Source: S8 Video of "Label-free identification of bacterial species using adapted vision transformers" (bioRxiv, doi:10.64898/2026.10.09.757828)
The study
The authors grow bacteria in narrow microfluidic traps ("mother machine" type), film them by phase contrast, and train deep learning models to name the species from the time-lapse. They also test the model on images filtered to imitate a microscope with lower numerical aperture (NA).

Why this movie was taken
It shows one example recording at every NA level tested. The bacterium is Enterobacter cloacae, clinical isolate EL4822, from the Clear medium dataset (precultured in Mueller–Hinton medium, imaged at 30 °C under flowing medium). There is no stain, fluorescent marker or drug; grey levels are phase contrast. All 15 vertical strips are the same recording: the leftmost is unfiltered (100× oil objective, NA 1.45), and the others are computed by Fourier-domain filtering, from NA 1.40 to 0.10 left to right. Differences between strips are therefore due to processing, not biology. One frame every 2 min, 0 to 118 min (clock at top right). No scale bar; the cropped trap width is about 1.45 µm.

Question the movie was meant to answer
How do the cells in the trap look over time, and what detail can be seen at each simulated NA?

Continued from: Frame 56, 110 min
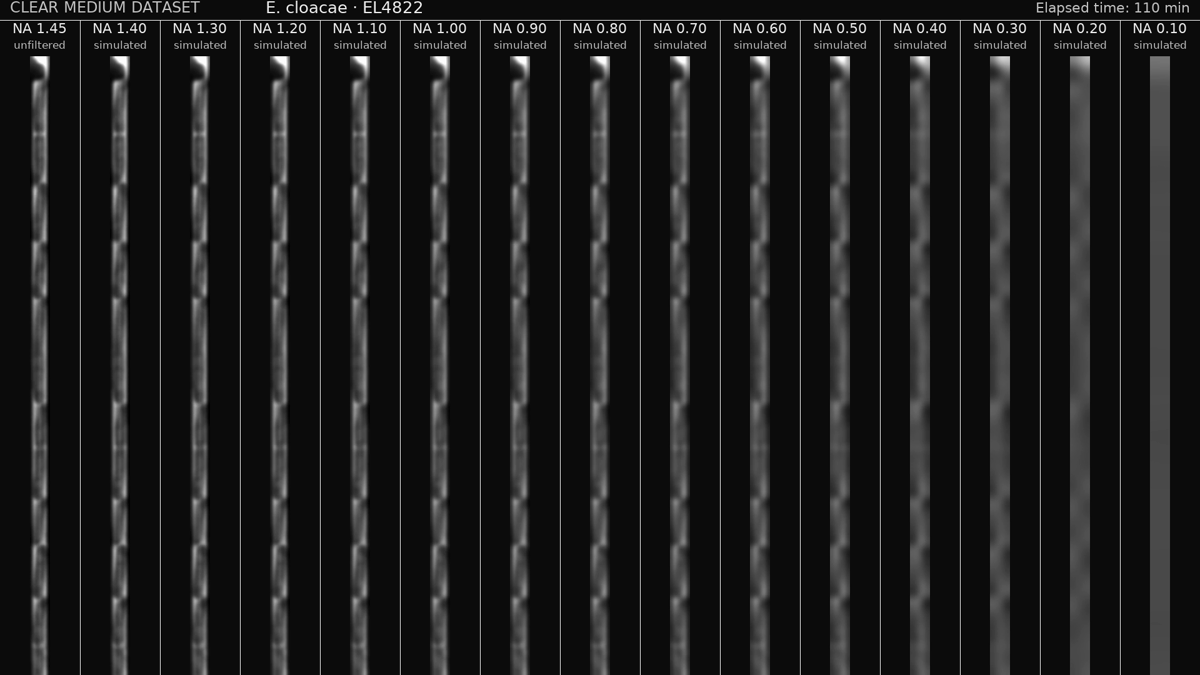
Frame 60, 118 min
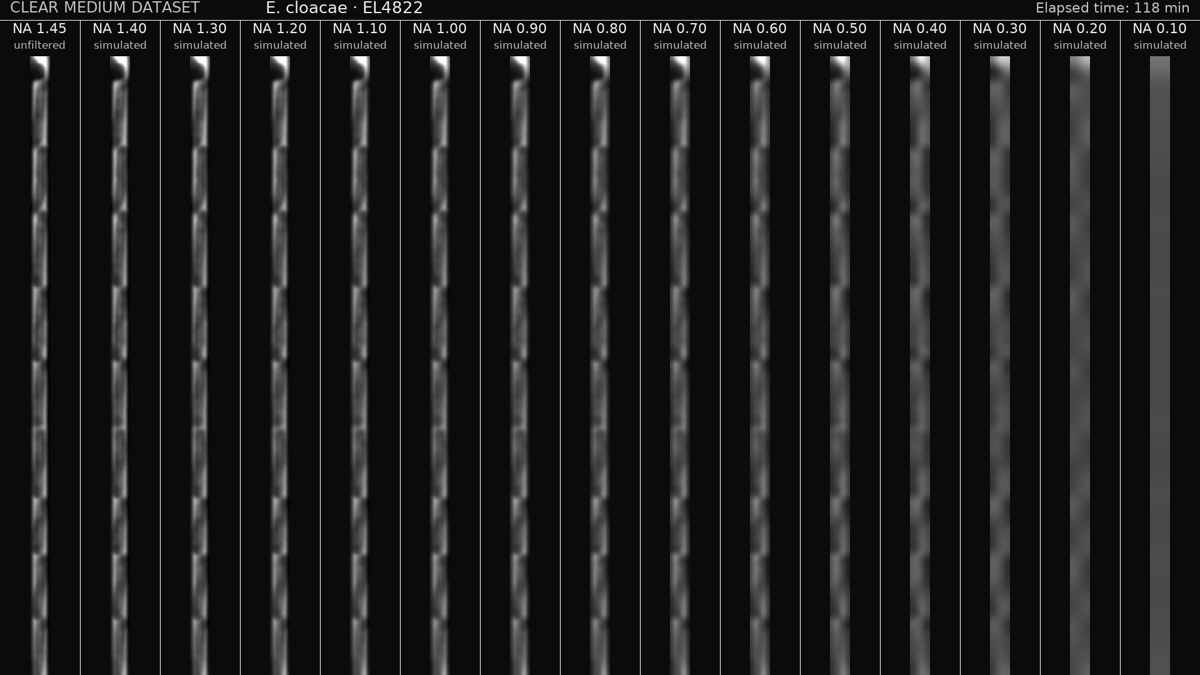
The last cells of this cycle are finishing septation at different times while the whole file keeps growing. The first cell from the closed end still had a straight septum at 112 min, then had tilted daughters by 114. The fourth held its sharp line until 116 and separated by 118, leaving daughters of about 4.2 and 5.0 µm. The third lagged: its mid-cell mark was barely visible at 112 min, had paired notches at 114 and a clear straight line by 116, and it is still unseparated at about 10.4 µm. Its halves are at most starting to shift and are probably still joined. Late septum assembly could explain this, since its growth did not slow.

All four lineages lengthened by about 26–31%, doubling in roughly 22 min, and pushed their outer end about 9 µm exitward. The second cell's daughters, each about 5.6 µm, show no clear septa.

Across the movie, growth sped up modestly, from a doubling time of 24–25 min in the first 20 min to about 21 min after 50 min. Length at visible separation rose from 5–6 µm to about 7–9 µm for most cells. Faster growth and larger cells together make my adaptation idea more plausible, though late tilting may inflate the rise in length.

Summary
*Enterobacter cloacae* cells grow in single file, add wall along their length and divide near the middle. A stop blocks the cells at one end, though in this chip design it lets medium through (PMC12416834), so their combined elongation pushes the outer cells towards the exit. The file's doubling time shortened from 24–25 min in the first 20 min to about 21 min after 50 min, without lasting pauses during or after division. One pale cell did not grow measurably, gaining about 1% in 4 min while the cells above it gained 10–11%, and its neighbours carried it out by about 10 min.

Two divisions became visible at 6 and 14 min, in cells 5–6 µm long. The file then mainly elongated, and further separations followed at 34–38, 46–56 and 62 min. Sisters nearest the closed end separated together at 68 min, two other cells by 72, and five neighbours at 90–92 min. The next round spread over 108–118 min, with one lineage still unseparated at 118. Straight mid-cell lines, probably septa, preceded slanted junctions between daughters, where new poles were probably rounding. Most later cells separated at about 7–9 µm, so the field went from roughly 16 shorter cells to about eight longer ones.

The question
This movie partly answers the question. The unfiltered strip clearly shows cell length, septation, tilting and growth, as in the frames at 10, 38, 68 and 118 min. Individual cells remain distinguishable to about NA 0.6. At 88 min the contrast of septa falls to about half near NA 0.5 and a quarter at 0.3, and they fade from sight near 0.4. The slanted junctions start about four times stronger and persist as blurred bands to about 0.3. Only faint shading remains at 0.2, and cell structure is lost at 0.1. Low NA therefore removes evidence of division before evidence of packing. One recording of one isolate, with simulated blur, cannot show which cues separate species or how accurately the model classifies at each NA. Loss of visible detail need not mean loss of classification: in earlier work on other species, a video classifier still reached an AUC of 0.96 on crops shrunk to 3×7 pixels (PMC12416834).

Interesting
1. The cells became longer while their growth sped up by about 15–20%. In the companion S1 Video, the five other traps of this isolate that could be measured also sped up, from doubling in 23–26 min to 21–22 min, and traps that began nearly empty also ended with long cells. A shared adaptation to conditions in the chip therefore fits better than crowding in one trap. In *E. coli*, rich medium enlarges cells by delaying FtsZ assembly through OpgH, which is conserved in its close relatives (PMC3723540), and division is delayed after a nutrient upshift (PMC10163005). I am confident of the lengthening and speed-up, but not of the cause. A longer preculture in the same medium and at the same temperature would test it.

2. Division may precede visible separation. One cell stayed straight until it was about 11 µm long and separated by 54 min; one half showed its own septum line by 58. Neighbours probably held sealed daughters in line. I am moderately confident. A membrane dye, an FtsZ reporter and photobleaching of cytoplasmic GFP would separate constriction, sealing and tilting.

3. Neighbours divided partly in step, closely around 92 min but loosely by 108–118. Shared ancestry and similar birth sizes could explain this, with variable septum timing eroding it. Confidence is low from one file. Comparing division times of sisters, cousins and unrelated neighbours across many traps would test it.

